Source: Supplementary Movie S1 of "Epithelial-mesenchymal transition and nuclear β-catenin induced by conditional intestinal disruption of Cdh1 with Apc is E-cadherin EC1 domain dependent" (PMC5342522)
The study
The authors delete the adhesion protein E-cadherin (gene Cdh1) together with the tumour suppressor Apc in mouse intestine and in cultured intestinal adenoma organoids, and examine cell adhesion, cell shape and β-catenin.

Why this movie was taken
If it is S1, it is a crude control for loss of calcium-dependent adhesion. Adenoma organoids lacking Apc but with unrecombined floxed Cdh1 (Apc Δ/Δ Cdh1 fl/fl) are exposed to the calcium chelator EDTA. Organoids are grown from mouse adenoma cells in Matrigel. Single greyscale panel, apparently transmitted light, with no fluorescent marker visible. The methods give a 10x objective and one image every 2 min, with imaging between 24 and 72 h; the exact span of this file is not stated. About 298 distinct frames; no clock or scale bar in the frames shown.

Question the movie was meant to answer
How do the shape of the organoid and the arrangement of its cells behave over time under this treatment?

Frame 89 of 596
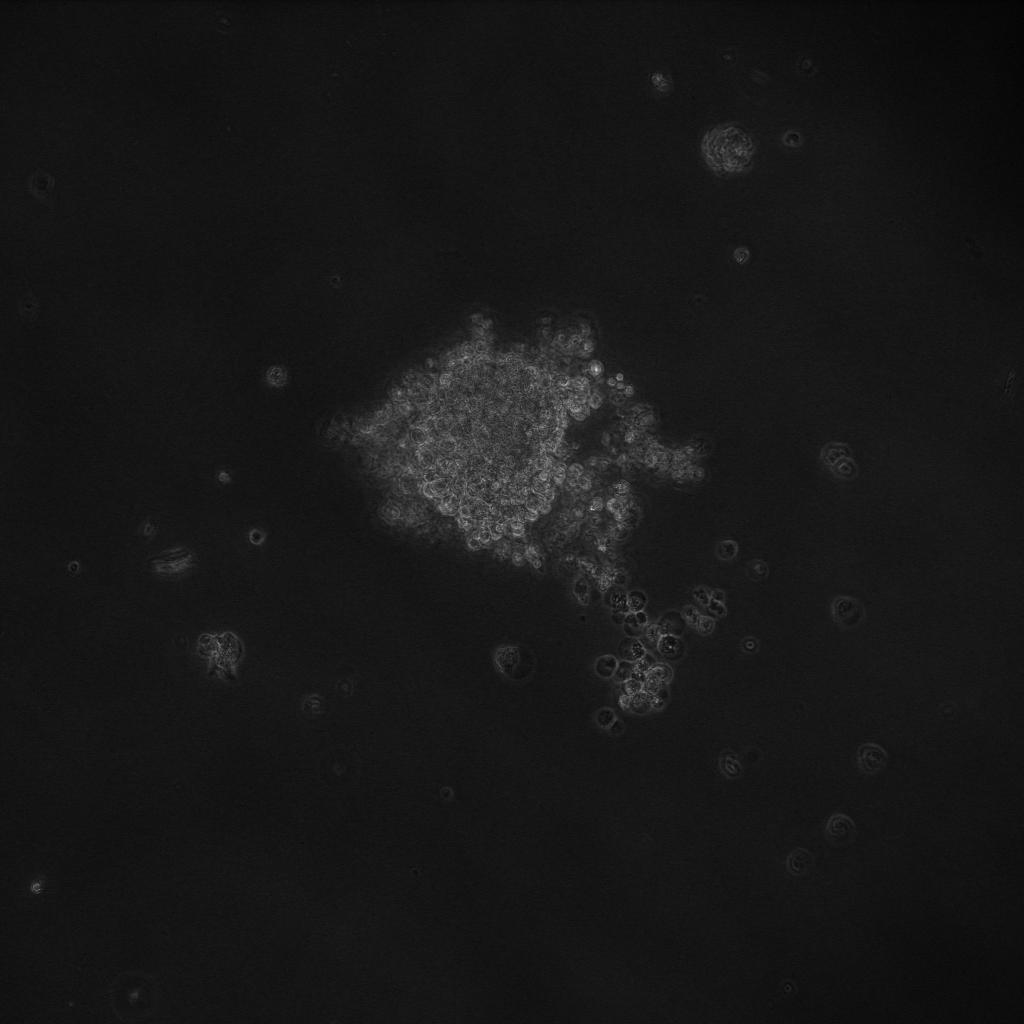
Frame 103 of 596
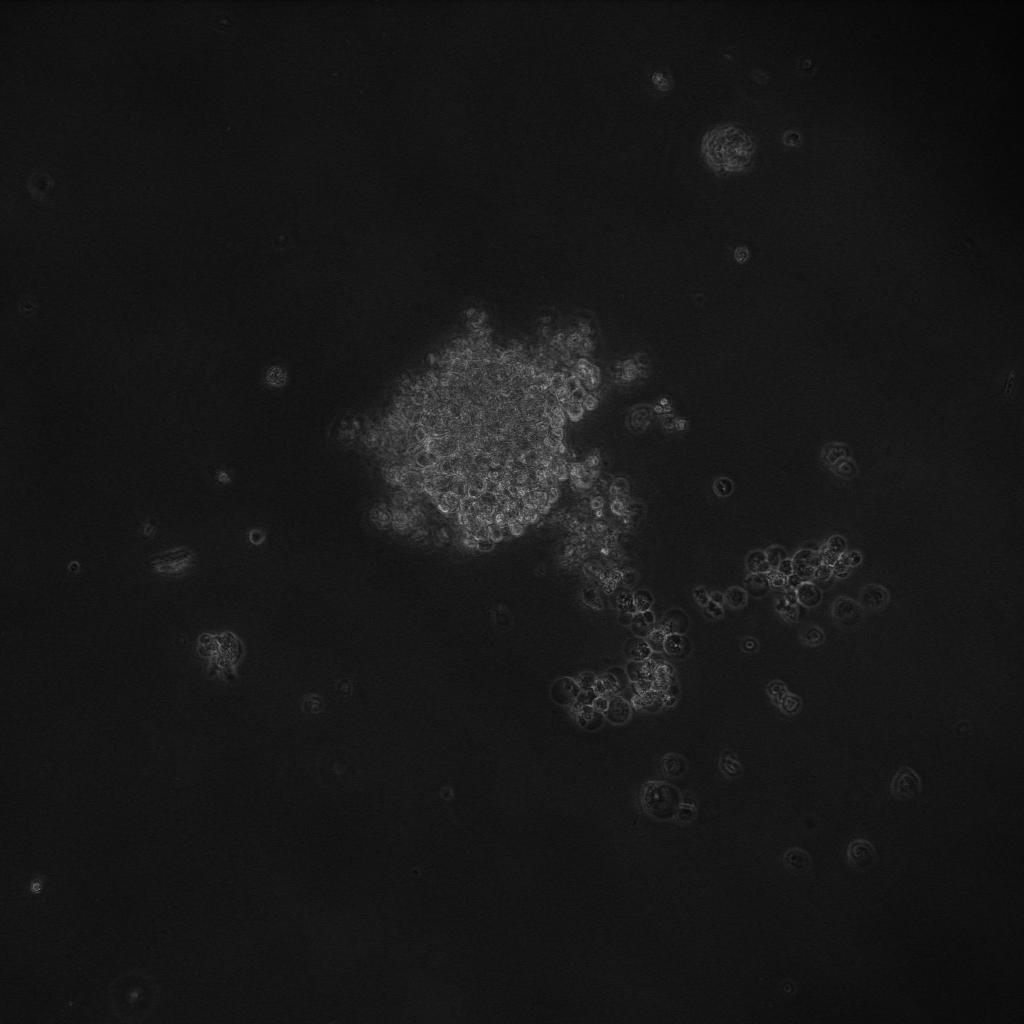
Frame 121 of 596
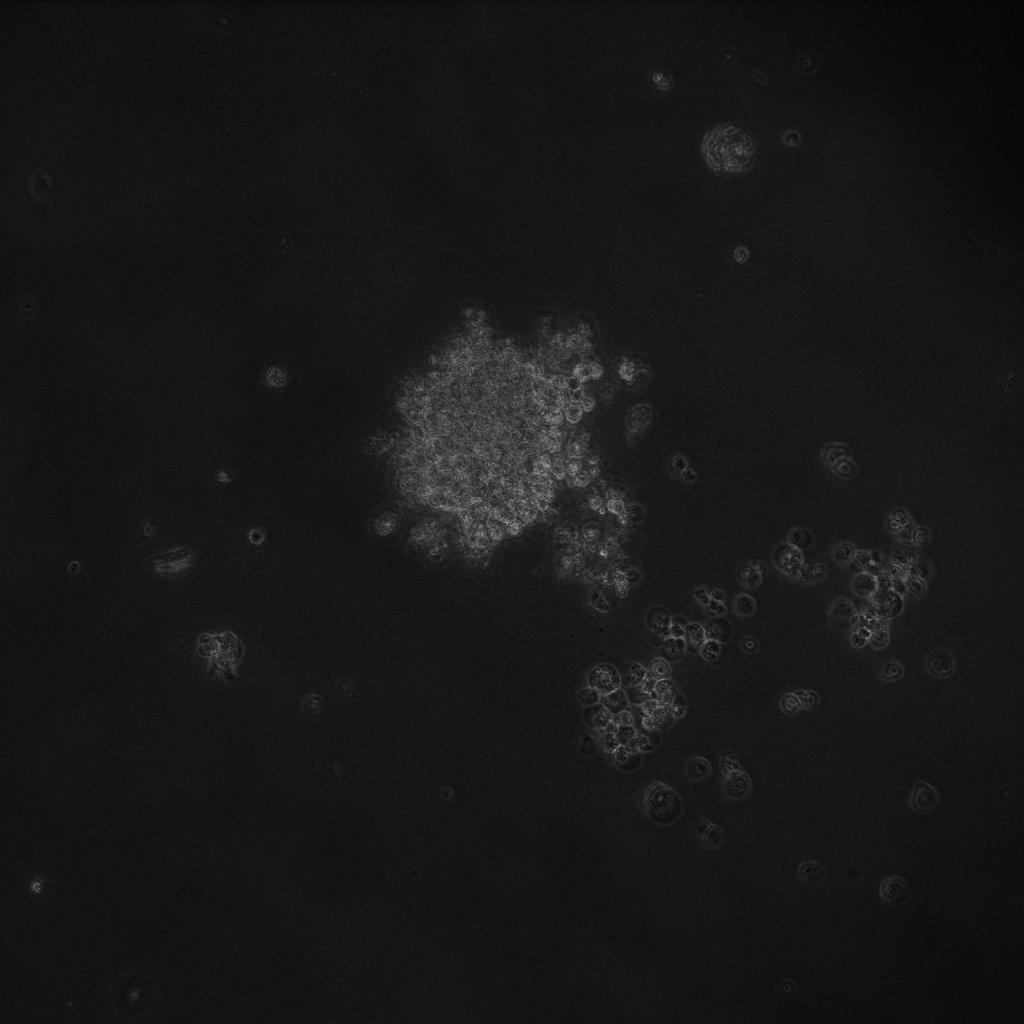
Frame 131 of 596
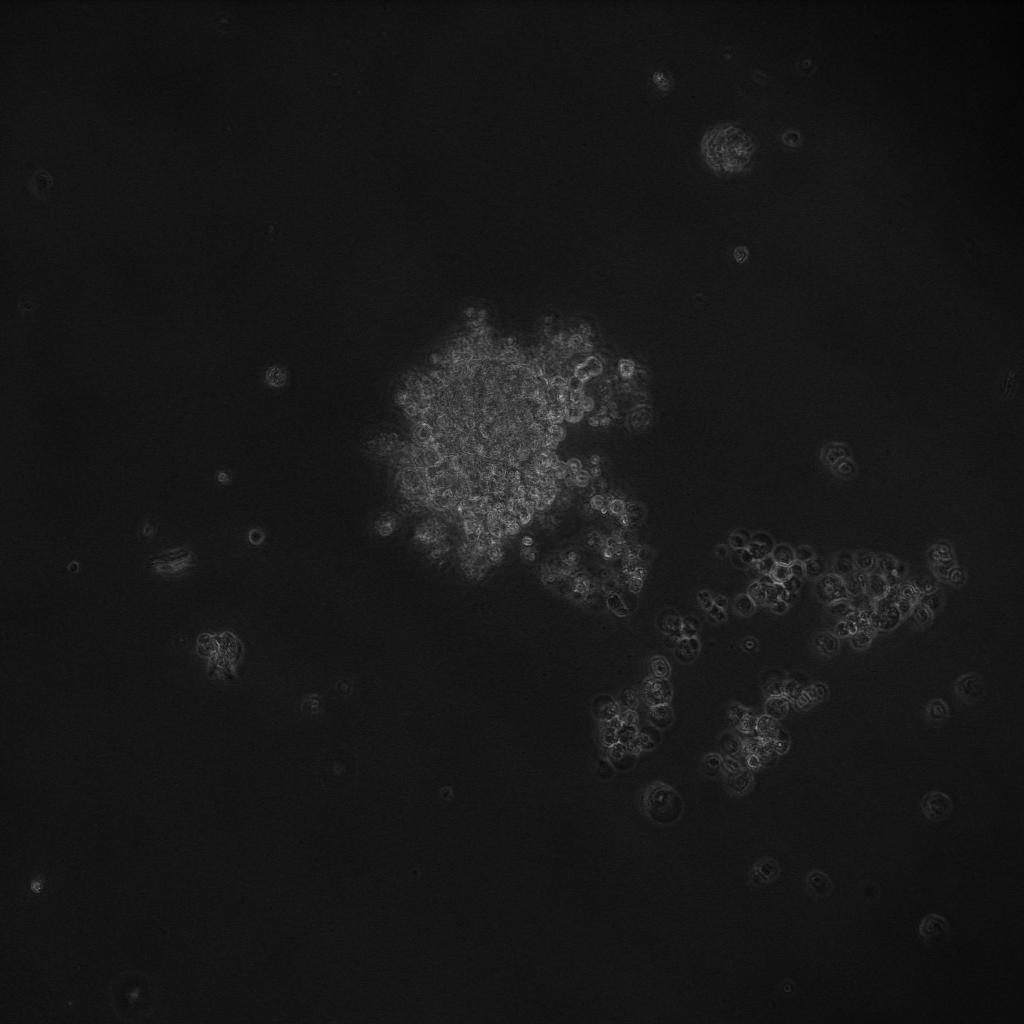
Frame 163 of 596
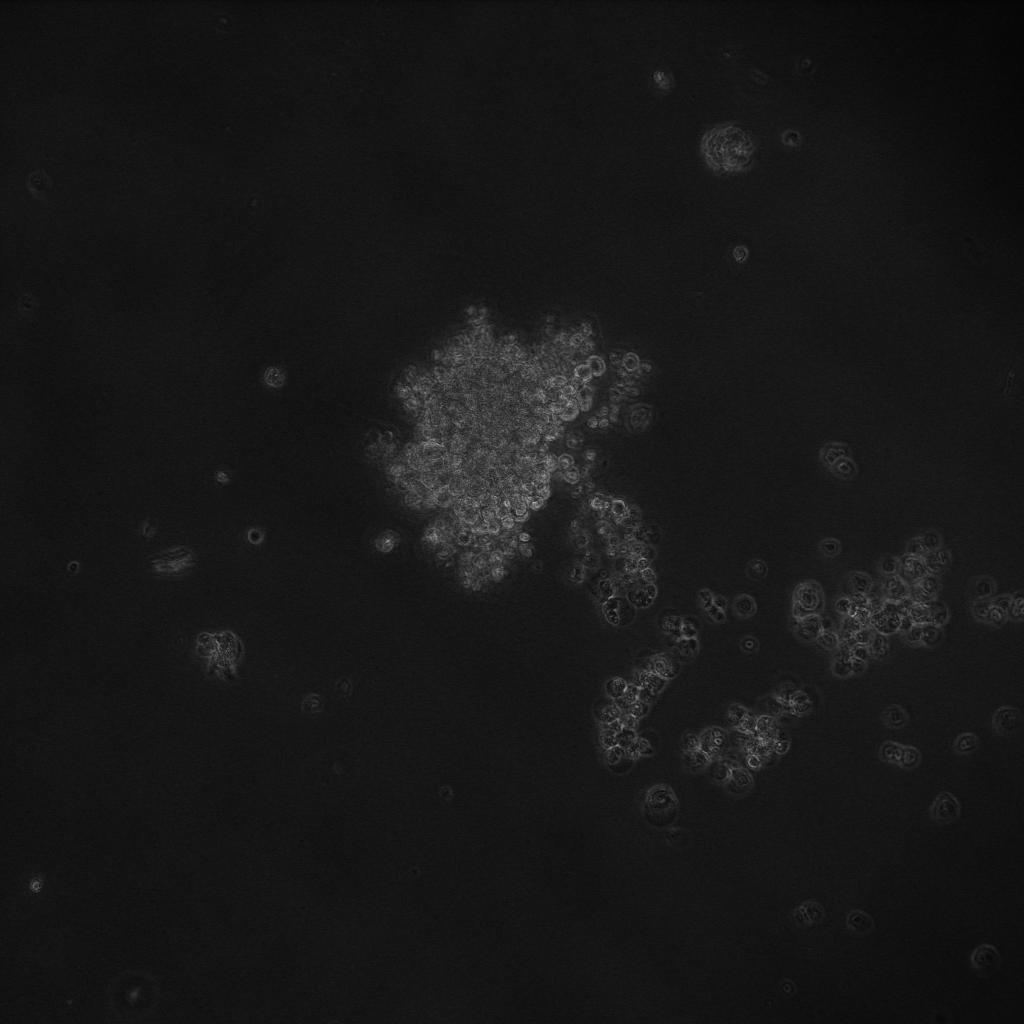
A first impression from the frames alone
Many fragments are narrow, hinging chains, which may mean strand tethers rather than cadherin contacts. Frames: cells often leave or persist as strips one to three cells wide (arm around 89, chain around 204-221, column 163-571, strings 255-323). These swing about one contact, catch other groups on touching and later let go. Inference: sticky, load-bearing but non-spreading links could be matrix strands, mucus or DNA from dead cells, and need not be residual E-cadherin or desmosomes. Established: DNA released by lysed cells makes EDTA-dissociated tissue clump, and DNase is commonly added to stop it. This would explain linkage, hinging and catching without any surviving junction, an option the notes do not consider.

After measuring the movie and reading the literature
Organoid pieces hang together after calcium removal
When calcium was removed from one mouse gut tumour organoid, cells left partly as strips and clumps that turned, joined other pieces and later broke apart, but the movie cannot show what held them together.

The decisive tests, DNase or matrix digestion with DNA and junction labels, cannot be run on this movie, and the one control that could be run went against the strand idea. So what links the pieces is untested.

Removing calcium makes an epithelium come apart, but rarely cell by cell. Here one Apc-deficient adenoma organoid shrinks and then sheds pieces, mostly to one side. The first reader saw many narrow, hinging chains and proposed strands of DNA, mucus or matrix as the link.

The behaviour is partly there. Of four events measured, one is a real pivot: a short chain halts, turns about 50-55 degrees against a single cell over frames 211-220, then joins a parked group. An arm turns about 84 degrees but travels 118 pixels meanwhile, so it tumbles. A column two to three cells wide stands from frame 163 to 567 and then loses its end, and a linked group splits over frames 251-267. Chains are a minority: median aspect ratio is 1.6, and 28% of 191 detections exceed 2.

One real thin strand, about 110 pixels long, lies below the organoid from frame 1, well above background. It straightens somewhat during the collapse and then keeps its place. A drifting cell nearly stops beside it for about five frames while two others keep moving. That looked like a tether until I counted stalls elsewhere: 33 of 62 moving tracks stall, and of the 20 with larger, more reliable objects 18 do so away from any segmented object. No other strand was found. Stopping is therefore ordinary here, and the strand has not been shown to hold cells. Within chains, averaged and stretched views show touching cell borders and no filaments, though thinner ones would be missed.

The simplest account is partial dissociation plus parking in a slow flow. EDTA lasted 10 minutes and weak E-cadherin label remained in treated organoids; tight junctions survived EDTA in hepatoma islands. New sticking between pieces is less well explained, and dying cells, reported in the paper, could add glue: DNA strands entwining cells are known from dissociated tumours.

The other two movies show intact cysts and crawling spindle cells, so this is one organoid with no replicate. The source paper reports fragmentation; in the passages and figures read it does not describe how pieces are linked. What remains new is a description of pieces turning, joining and parting, an ordinary case of incomplete EDTA dissociation.

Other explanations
(a) DNA, mucus or other sticky material from dying cells, alone or added to surviving contacts: about 22%. For: pyknotic nuclei and cleaved caspase 3 in the paper; the chain joins a parked group on meeting it; DNA strands entwining cells are described in dissociated tumours (PMC4888249). Against: no filament seen between chain cells with averaging and strong stretch, although that display does show the separate thin strand. Thinner strands, or ones under the cell halo, would be missed.
(b) Matrix strands or creases as the general link: about 5%. For: one strand, one cell stalled beside it. Against: it predates shedding, only one was found, it keeps its place after clumps cross it, and 18 of 20 reliable stalls lie away from any segmented object, with no other strand visible. It may be a Matrigel fibre, a gel crease or a fibre on the coverslip.
(c) Parking on gel or glass, or pauses of the flow, explains most catching, with little cell-cell adhesion: about 18% as the main account. For: the stalls in open ground, about half or more of which resume. Against: arm and chain turn as connected bodies.

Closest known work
Nearest, PMC5342522 (opened, passages and figures): same experiment, reports fragmentation. Left as new: only the description of how pieces turn, join and part, in one organoid.
PMC2025499 (opened, passages): rat ascites hepatoma islands in 2 mM EDTA; tight junctions intact while desmosomes, intermediate junctions and simple apposition alter. Differs: electron microscopy, no movie, no chains.
PMC4888249 (opened, passages): DNA from dead cells in dissociated brain tumours forms long semi-translucent strands entwining many cells; DNase reduces it. Same: the proposed glue. Differs: mechanical/enzymatic dissociation of brain tumour.
PMC2905707 (abstract only): most desmosomes in tissues are calcium-independent.
PMC9852560 (abstract only): laminin lattice formation is calcium-dependent, so EDTA might loosen Matrigel (inference).
Searches for strand-linked fragments or organoid fragmentation movies under EDTA found no equivalent.

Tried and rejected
Cell snagged by the visible strand as proof of tethers: weakened by the stall control, in which gaps use equivalent-circle radii and small detections are noisy. Strand pulled straight by that cell (first impression): rejected, the later line overlays the early trace and the fixed-endpoint trace cannot test tautness at f58-63. Arm as a hinge: rejected, it travels 118 px while turning. Duplicate or spliced frames: none. Stage drift: small. Late row-minimum strand tracing failed in cell halos. First arm/chain tracking locked onto wrong objects, replaced by local crops. Static-particle tracker jumped at f65; only f56-64 used.

